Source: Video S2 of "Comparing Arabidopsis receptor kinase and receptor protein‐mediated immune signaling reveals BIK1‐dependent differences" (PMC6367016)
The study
The authors compare immune signalling in Arabidopsis thaliana set off by two classes of cell-surface receptor: receptor kinases (such as FLS2, which senses the bacterial peptide flg22) and receptor proteins (such as RLP23, which senses the peptide nlp20). They measure many early and late responses side by side.

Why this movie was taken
It is part of the comparison of early responses. It is a time-lapse of a seedling root expressing R-GECO1, a genetically encoded sensor of cytoplasmic calcium (brighter when calcium rises), treated with nlp20 (10 µM in the matching figure). A companion movie shows flg22. Single panel, in what looks like false colour from black and blue (low) to white (high); no colour key is given. The printed clock (h:min:s) runs from 00:00:00 to 00:15:59.790 over 300 frames, about 3.2 s apart. The moment of peptide addition relative to the clock is not stated. No scale bar is visible, and nothing in the frames is labelled except time.

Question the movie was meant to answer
Does cytoplasmic calcium in the root change during nlp20 treatment, and if so, when and where?

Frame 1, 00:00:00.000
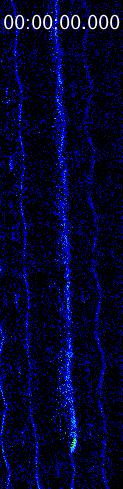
The system is an Arabidopsis seedling root whose cells carry R-GECO1, a calmodulin-based sensor that fluoresces more strongly when it binds cytoplasmic calcium. Plant cells keep this calcium very low, around 100 nM, by pumping it into the vacuole, the ER and the cell wall, so opening channels briefly can produce a strong signal. The experiment probes whether nlp20, a fragment of a microbial toxin family, triggers such an opening. In other work, its receptor RLP23, which lacks a kinase domain, pairs with the adaptor kinase SOBIR1, and the complex recruits BAK1 to signal (PMC6637861), whereas FLS2 carries its own kinase.

The root now appears to be near rest: its shaft gives only a weak, grainy signal, with no bright zone or travelling front. The signal lies almost entirely along one edge of the root, the concave flank of the slightly curved tip, and is strongest in a small patch there. Sensor-rich meristem cells, or a calcium rise in the tip, would be expected to light more of the root's width. An edge this narrow, matched by thin flanking lines that are probably not root tissue, more likely reflects a root lying slightly displaced in an image from which a baseline has been removed.

Because the time of peptide addition is unknown, this frame is a starting reference, not a proven untreated baseline.

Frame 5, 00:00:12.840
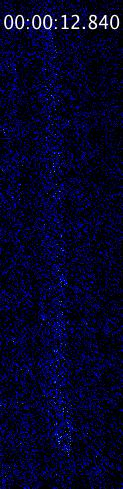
The root shows no calcium rise in these first 13 seconds, and no wave starts anywhere along it. Instead, the R-GECO1 signal changes sides: the concave edge of shaft and tip fades, mostly between about 3 and 6 seconds, while the convex edge gains a little, leaving sparse speckle spread across the root.

Pumps can clear cytoplasmic calcium, and the sensor can release it, within seconds, so a brief disturbance from handling could be subsiding. However, clearance alone would not raise the opposite edge, and it would not explain why the thin flanking lines, probably not root tissue, fade in step. A slight sideways movement of the root explains all three better than a coordinated calcium drop. A small real decline could be hidden beneath that.

The earlier idea that the tip patch was an edge effect is strengthened, because a patch tied to sensor content would not vanish in seconds. This dim, flat state is the better reference for later frames, though it says nothing yet about RLP23 signalling: peptide-triggered calcium influx usually follows a lag, and the addition time is unknown.

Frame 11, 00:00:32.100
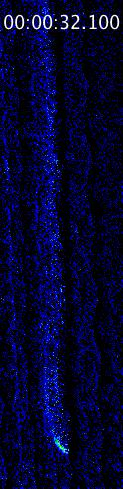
The outer flank of the root tip gains R-GECO1 signal steadily over about 20 seconds, from faint speckle to a narrow crescent that is now the strongest signal in the root. If this is calcium, it is rising in a few surface cells, probably root cap or epidermis, on the convex side of a slightly curved tip. Stretch-activated channels could do this: in other work, bending a root raises calcium on its stretched side within seconds. A peptide bathing the whole root would not obviously favour one flank.

The shaft brightens more weakly and along its whole length together, with no front leaving the tip. The flanking lines strengthen too, and a dark strip deepens along the opposite side of the root, a pattern that sideways drift in a background-subtracted image would produce. That could also explain the crescent, and if so the flat state I called the better reference may just be the best-aligned moment. RLP23 signalling is not yet demonstrated.

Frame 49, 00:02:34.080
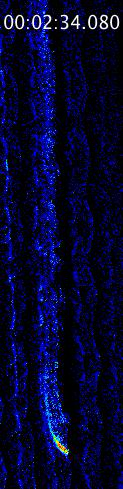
The root still shows no organ-wide calcium rise. Signal gain stays concentrated on the convex flank of the tip, where the crescent strengthens until roughly 1.5 to 2 minutes, then levels off. From about 50 seconds, a thinner, weaker line extends from it along the same flank toward the shaft, probably over the meristem and young elongating cells. The shaft gains little and carries no travelling front.

If this is calcium, entry and pumping may have reached balance in a few surface cells, perhaps stretched by bending. But a peptide-evoked wave would be expected to spread into neighbouring cells, and a brief mechanical spike would have subsided by now. A sustained narrow rim is better explained by slow growth, bending or drift moving bright tissue into formerly dark background, particularly as the flanking lines also sharpen and the dark strip persists on the opposite side.

In other work, flg22-triggered root calcium rises begin within minutes, so the absence of a clear RLP23 response here may reflect lag or later peptide addition.

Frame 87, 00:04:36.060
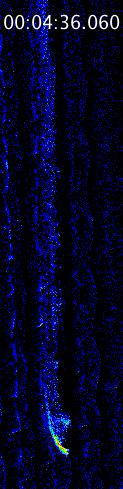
The root tip may be starting a second, separate local calcium change. Scattered speckle on the concave side, just behind the tip, is slightly raised by about 2:55 and then stays flat for over a minute. From about 4:15 it gathers into a small patch, which roughly doubles in strength in the last 20 seconds and is most compact and distinct at 4:36. These are probably meristem or lateral root cap cells. Sideways drift should darken this flank, so simple drift explains the patch less well than the crescent. The shaft also looks slightly weaker by the end, which argues against a general brightness gain. Still, R-GECO1 signal here is weak and the sharpest rise rests on the latest view, so tip rotation or refocusing remains possible.

The convex crescent fluctuates without a lasting rise and ends as a narrower, longer rim, consistent with slow growth or bending. No front leaves either site. In other work, flg22 responses in roots often begin near the tip or elongation zone and then spread; spread from this patch would better support RLP23-driven calcium entry.

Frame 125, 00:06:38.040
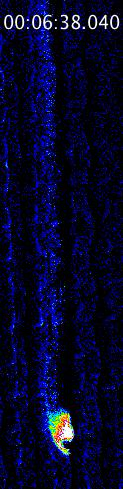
The root tip now mounts a strong local calcium rise, most likely real: the concave-side patch grows for two minutes while the shaft as a whole and the flanking lines barely change. This makes the rotation or refocusing I allowed for earlier unlikely.

R-GECO1 brightens first in a small spot on the concave flank and spreads across the root by about 5:37, with the middle of the width climbing at a fairly even pace until the end. Its peak shifts tipward by about a third of a root width and reaches the display limit from about 6:03, so the later rise there cannot be measured. By then the first spot has stopped gaining while its neighbours continue. The zone approaches the convex crescent and creeps shootward by less than half a root width, ending sharply near the probable meristem.

Such a gradual build-up suggests that cells open channels progressively and neighbours join, with influx outpacing pumping. RLP23–SOBIR1–BAK1 signalling could drive this, and the confinement may reflect where receptor or channels are abundant, or peptide reaching one flank first. A weak, isolated patch in the shaft, about seven root widths behind the tip, also brightens and fades around 4:50; no front links it to the tip, so it may be an independent local event. Without the addition time or an untreated root, a mechanical or spontaneous rise remains possible.

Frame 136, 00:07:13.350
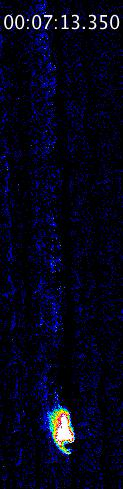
The calcium rise at the root tip is still deepening, although the cells that responded first are already starting to recover. R-GECO1's display-limited core widens from the concave flank toward the middle of the root and lengthens shootward as a tapering wedge, with little gain after about 7:00. Meanwhile the original spot on the concave flank slips below its plateau. The response is thus handed across the root rather than rising everywhere together, as expected if each cell opens its channels for a limited time. Because the core is at the display limit, it cannot show whether its calcium has peaked.

New tissue still joins slowly: the shootward edge creeps on by a small fraction of a root width, and cells on the concave side nearer the apex brighten. The shaft and flanking lines dim together in the latest view while the tip stays bright, which suggests an imaging shift rather than falling shaft calcium and further supports a real tip rise. A dark notch persists tipward of the core but is partly filling, so it may mark late-responding root cap cells or a subtraction effect of tip movement. The confined response fits locally active RLP23 signalling, but still does not prove it.

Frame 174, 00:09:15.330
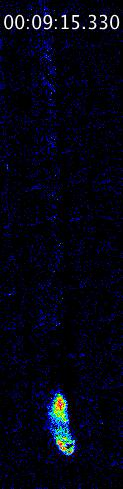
The root tip has begun clearing its calcium, while the response creeps shootward. R-GECO1 stays near the display limit until about 7:32; the concave flank, where the response began, has already lost nearly half its signal by 7:52. The middle of the responding zone then falls fastest, leaving by 9:15 a dim stretch between two stronger pockets, one at the shootward end and one along the convex rim of the tip. Cells there probably close channels while Ca²⁺-ATPases and exchangers move calcium into stores and the cell wall. Reversal in the same tissue argues against lasting damage.

The shootward edge advances steadily while the tip end holds still. It covers about two-thirds of a root width in two minutes, far slower than the long-distance calcium waves reported in salt-stressed roots. Each position peaks later the farther it lies behind the tip, so sequential activation, from peptide arrival or cell-to-cell signalling, could explain the advance. The crescent also brightens until about 7:55, so rim cells probably join late.

The more mature shaft carries no wave, its slight dimming again shared with the surroundings; the isolated patch seen earlier flickers only marginally near 8:00. A delayed, transient, moving rise fits RLP23 signalling, but an untreated root is still needed.

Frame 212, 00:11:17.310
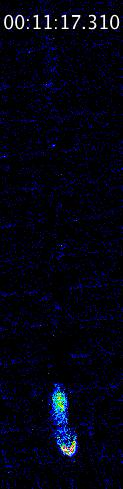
The tip is now in two states: cells behind it continue clearing calcium, while its outer rim stays bright. The middle stretch dims further, and the shootward pocket edges shootward until about 9:57, then holds its place and fades steadily. Advance therefore stops as the pocket declines, as expected if fewer new cells open channels and pumps overtake influx in those already responding. The more mature shaft never joins.

The rim signal instead changes sides. The convex flank, bright since early in the movie, loses about half its R-GECO1 signal after 9:34, while the apex and concave flank more than double; by 10:16 they form a cup around the apex, and by 11:17 the concave side is the brighter. Root cap or epidermal cells there may be taking in calcium late. However, the faint signal along the shaft fades on its convex edge over the same minutes, and the outer edge of the cup hardly advances, so the root drifting back toward its concave side against the subtracted background explains the switch better. The transient behind the tip is thus the firmer candidate for RLP23 signalling.

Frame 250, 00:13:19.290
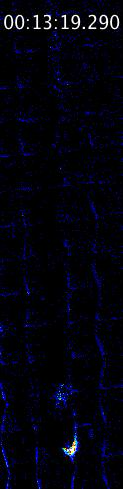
The cells behind the tip have nearly finished their calcium transient, nearly nine minutes after it first became distinct. R-GECO1 signal is lost first in the stretch next to the tip, gone by about 12:18, and the remaining pocket then shrinks from its tipward side to faint speckle, its shootward edge barely moving. Cells that responded first thus recover first, as expected if each opens channels for a limited time before pumps restore rest. That fits RLP23 signalling that switches on and then attenuates, though the movie does not identify the trigger.

The rim does not share this recovery: it stays near the display limit, but shrinks toward the concave flank, opposite the early crescent, and grows a thin shootward line from about 12:37. The flanking lines sharpen alongside, and the convex side goes dark, so growth or drift now explains the rim better than slow calcium clearance. Such movement may exaggerate the pocket's final drop, but its decline began earlier.

The mature shaft still shows no calcium wave. One compact spot about seven root widths behind the tip brightens weakly between about 11:20 and 11:50, then vanishes. It lies where the shaft flickered earlier and has no link to the tip, so it is probably a separate local event in one or a few cells.

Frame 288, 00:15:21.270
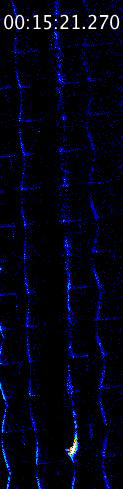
The cells behind the root tip complete their visible calcium transient: the last R-GECO1 speckle in the shootward pocket fades steadily and is almost gone by 14:01, a little over nine minutes after the response became distinct. Pumps and exchangers have probably restored near-resting calcium, although a small residual rise could lie below the display floor. This loss precedes the stronger line pattern seen from 14:20, so movement contributes less to the final drop than I allowed earlier.

The mature shaft then gains a thin signal along the edge continuous with the tip's concave flank, appearing over much of its length together rather than advancing from the tip. The flanking lines strengthen in step and the opposite side of the root stays dark, so drift explains this better than a late calcium wave. Faint speckle beside the former pocket belongs to this edge and is not convincing evidence of a second response. The bright rim, still at the display limit, narrows toward the same flank, so slow calcium clearance there remains unproven.

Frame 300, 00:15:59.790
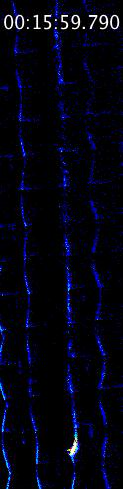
The root makes no new calcium response in these last 39 seconds. The cells behind the tip that carried the transient stay dark across most of the root's width, so their return toward rest holds for nearly two minutes after the last speckle faded. R-GECO1 shows no second rise there, as expected if the channels stay closed or the receptors are desensitised, though two minutes is too short to tell these apart.

The rim at the tip stays near the display limit with little net change, and the thin line along the mature shaft only flickers, as do the flanking lines, so neither adds evidence for calcium entry.

The movie thus supports one delayed, local transient near the probable meristem, with limited shootward spread and no visible wave in the mature shaft. RLP23 signalling is a plausible cause, but proof needs the addition time and mock-treated or *rlp23* mutant roots.

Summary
The root keeps cytoplasmic calcium low by pumping it into stores and the cell wall, so opening channels raises it quickly; R-GECO1 reports that rise. Early on, the root is near rest apart from rim signal at the tip that movement can explain. Faint speckle just behind the tip stays flat from about 2:55, then gathers from 4:15 into a distinct patch on the concave flank by 4:36. The response spans the root by 5:37 and reaches the display limit from about 6:03, suggesting that influx outpaces pumping in probable meristem cells. The first-responding flank begins to recover before 7:13, while the core is still strengthening. Overall signal falls after about 7:40, while the shootward edge advances slowly until about 10:00. Recovery is complete first nearest the tip, by 12:18, and the last pocket is almost dark by 14:01. No second tip rise follows by 15:59.

RLP23, acting with SOBIR1 and BAK1 (PMC6637861), plausibly opens the channels, but the movie shows only their output. The bright rim lies on the concave flank at 0:00, the convex flank from 0:30 to about 10:00, and the concave flank again at the end. That switching favours movement.

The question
Partly. Cytoplasmic calcium very probably rises during nlp20 treatment, as one slow local transient within about three root widths of the tip. It is distinct by 4:36, strongest between about 7:00 and 7:40, split and fading at 11:17, and almost gone by 14:01. The mature shaft shows no wave, only weak, brief flickers in one small patch about seven root widths behind the tip. The strongest evidence is a rise and fall in tip tissue while the shaft and flanking lines stay weak.

The companion flg22 root responds elsewhere: its calcium rises from about 1:00–1:30 on its own clock in the probable elongation zone, peaks near 4:15, spreads far up the shaft and leaves the meristem dark. It also shows a one-sided bright tip rim and flanking lines that keep strengthening as the transient fades, which supports reading these features as movement.

The true lag is unknown because the addition time is not stated. Display saturation hides the peak's size and exact time, and small shaft rises could lie below the display floor. Without mock-treated or *rlp23* roots, the movie cannot attribute the transient to nlp20.

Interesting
1. The response is confined to the tip and creeps shootward by about two-thirds of a root width in two minutes, in tissue that stays dark in the flg22 root. Receptor or channel distribution, uneven peptide arrival or slow cell-to-cell signalling could explain this. I am confident of the confinement, not the cause; each treatment is one root. Map RLP23, SOBIR1 and FLS2 reporters, track labelled peptide, and apply nlp20 locally.

2. Cells that respond first recover first: peak times run from about 7:00 near the tip to about 10:00 in the shootward pocket. Each cell may have a limited response that starts later farther from the tip, or pumping may differ by zone. I am fairly confident of the order. Record single cells with a ratiometric sensor, test calcium-pump mutants, and repeat nlp20 to probe desensitisation.

3. The apical rim stays bright after the transient ends. Prolonged root cap calcium is possible, but I favour movement: the final shaft and flanking lines closely resemble those at 0:00, and bright edges switch sides. Confidence in persistent calcium is low. Check unsubtracted, registered images with a calcium-insensitive marker and mock treatment.

